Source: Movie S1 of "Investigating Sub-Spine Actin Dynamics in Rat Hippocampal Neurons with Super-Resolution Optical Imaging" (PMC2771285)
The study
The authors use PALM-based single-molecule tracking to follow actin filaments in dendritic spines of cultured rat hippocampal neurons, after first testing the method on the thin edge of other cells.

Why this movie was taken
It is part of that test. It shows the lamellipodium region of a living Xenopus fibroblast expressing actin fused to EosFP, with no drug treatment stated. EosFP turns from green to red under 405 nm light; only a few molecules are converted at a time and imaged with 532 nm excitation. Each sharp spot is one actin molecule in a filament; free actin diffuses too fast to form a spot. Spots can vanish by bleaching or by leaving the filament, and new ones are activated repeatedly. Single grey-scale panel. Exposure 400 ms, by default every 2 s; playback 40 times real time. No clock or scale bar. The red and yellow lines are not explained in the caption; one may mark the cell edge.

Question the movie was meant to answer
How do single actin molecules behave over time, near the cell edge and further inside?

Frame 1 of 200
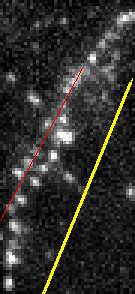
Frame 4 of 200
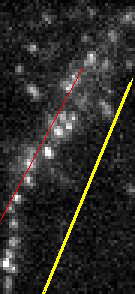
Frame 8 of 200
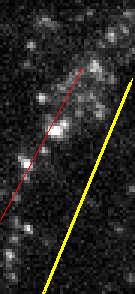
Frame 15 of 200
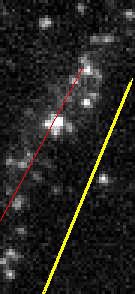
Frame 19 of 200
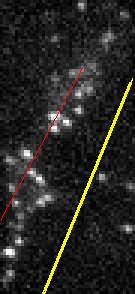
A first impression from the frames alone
Filament-bound actin fills the outer strip out of phase along the edge, like a lateral protrusion wave. Seen: in frames 1-8 the upper strip holds haze and several molecules while most of the lower strip is nearly empty. By frames 18-25 the outermost upper molecules have moved close to the thin line and few are seen behind them. Meanwhile the lower strip fills from frame 19 and molecules reach the thick line by frames 25-30. The lower strip is thinning by frame 40 and carries mainly inner haze at 45-46. The summary treats the strip as one unit that empties and refills, but here neighbouring edge segments seem to alternate. Established: protrusion-retraction waves can travel laterally along the edges of other spreading or migrating cells. Inference: assembly or protrusion may have shifted along this edge within about 40 s. Rivals are patchy photoconversion, a small number of molecules, and a lobe moving through the view.

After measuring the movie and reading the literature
Actin lobes on one edge swap once
Along one cell's edge, actin filaments in an upper patch faded while a separate lower patch about 5 micrometres away filled and then faded; this was seen once, the gap between them stayed dark, and it looks more like separate local bursts than a wave running along the edge.

What cannot be tested comes first. The movie has no membrane marker, no record of the activation light and no label for any regulator. Protrusion and its cause are therefore inferences.

What is seen is one alternation in one Xenopus fibroblast. At frames 1-8 the upper strip is three times brighter than the lower; by frames 25-30 this is reversed more than fivefold, and by 40-46 both are dim. Maps and enlarged frames show a compact lower lobe from frame 19 to about 42. The observation is real, although molecules lined the inner part of the lower strip from the start.

The lobe was not carried outward as a piece. Its outer limit advanced about 7 um/min in frames 18-28, while 14/14, 15/16 or 14/16 molecules born then moved inward, depending on linking radius, and none outward faster than 2 um/min. Reversing time gave 25/28 outward, so the test can see outward motion; it followed only 66% of synthetic fast spots for five frames or more. New filament assembly is the simplest account, but births were scattered rather than stepping outward, which random photoconversion would also give. The upper patch receded at 2.2 um/min with its molecules flowing at 2.0. The lower lobe faded faster than flow allows, so disassembly, bleaching or defocus took part.

Interior births stayed level (9 then 11) while upper fell 11 to 2 and lower rose 11 to 21. This makes global light changes unlikely; patchy light is not excluded.

Evidence for a wave: the lower half lags the upper by 20 frames (p=0.016), onset and offset show some downward order at lower thresholds, and 1 of 8 neighbouring sector pairs in Movie S2 is significantly lagged, within a run of three lags in one direction. Evidence against: the lag disappears after frame 46 (p=0.43), the segment between the patches stayed dark, the upper patch emptied away from the lower lobe, and onset order vanishes at a higher threshold. The second S1 episode was largely co-active. A wave is less likely here, not excluded.

In S2, one melanophore, 8 of 36 sector pairs were anti-correlated and 18 positively correlated: neighbours can differ, without a general alternation.

The paper's Fig. 1 uses a fixed edge and reports flow against distance; Figs 4C, S1 and S2 do not address this. Local transient lamellipodia, bulges and waves are established (PMC3914813), as is micron- and minute-scale heterogeneity. Verdict: real, probably an ordinary local burst; a lateral wave is not supported by this single event.

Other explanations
1. Lateral wave, upper to lower (about 13%). For: lower lags upper by 20 frames, r=0.66, surrogate p=0.016 over the whole movie; weak downward onset order at low threshold, rho 0.60, p=0.09; offset also ordered at one threshold, rho 0.81, p=0.014; in S2 three neighbouring sector steps lag in one direction (20, 8, 20 frames; p=0.06, 0.09, <0.004), though the other five are not significant. Against: without frames 1-46 the S1 result disappears (p=0.43), so it is one event; the gap (s110-140) is dark (3.5 by frames 11-15, about 0 in 16-46) when a wave should cross; onset order vanishes at threshold 20 (rho 0.11, p=0.82); the upper patch empties away from the lower lobe (rho -0.83 to -0.88).
2. Patchy photoconversion (about 4%). For: light not recorded. Against: interior births 9 then 11 while upper falls and lower rises; inner-line mean stays 30-44 in frames 1-37. Not excluded without a light map.
3. Small numbers (about 4%). The alternation itself exceeds them (p=0.003 post hoc; 40-50 grey levels against outside sd <1); a repeating rule does not.
4. Sliding or lifting lobe (about 4% as whole cause). Against: inward tracks with working control; spot width 3.31 px in lobe vs 3.36 on the inner line, frames 19-36. For: 34% of synthetic fast outward spots were not followed for 5 frames, so a few fast ones could be missed; lifting at frames 38-46 is possible.

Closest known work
Nearest opened: PMC3914813 (passages read), Formation of Transient Lamellipodia: local lamellipodia that form and collapse, lateral waves, bulges that split and travel, and XTC-cell morphodynamics identified with excitable dynamics (citing Ryan et al. 2012). Same kind of event; no single-molecule record of this alternation in the passages read.
PMC5923236 (opened; passages): protrusion is heterogeneous and fluctuating on micron and minute scales; edge velocity, not single molecules.
PMC2535565 (opened; passages): lamellipodium/lamellum flow zones, transient narrowing and regrowth with adhesions; not lateral alternation.
PMC3318140 (Ryan et al. 2012): attempted, not in the open collection; probably closest cell type, known only through PMC3914813.
PMC4167701: abstract opening only, local lamellipodial advance/retraction.
Left as new: only the single-molecule detail of one lobe whose outer limit advances while its visible molecules flow inward, which known treadmilling predicts.

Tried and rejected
Haze as volume marker: lamella equals outside. Repeating phase in S1: zero-lag r=0.10, at the 0.70 quantile of circular shifts; lag-20 p=0.016 over all frames but 0.43 after frame 46. Lower retreat speed (6.9 um/min) as edge retraction: it is largely fading. Onset-order speed (~8 um/min): absent at threshold 20. Births as an ordered assembly front: scattered, so my earlier statement that molecules were added progressively farther out is withdrawn. Stationary spots near or outside the yellow line gave false low-d entries and were ignored. S2 scale unknown; its adjacent sectors are mixed, r -0.22 to 0.64.

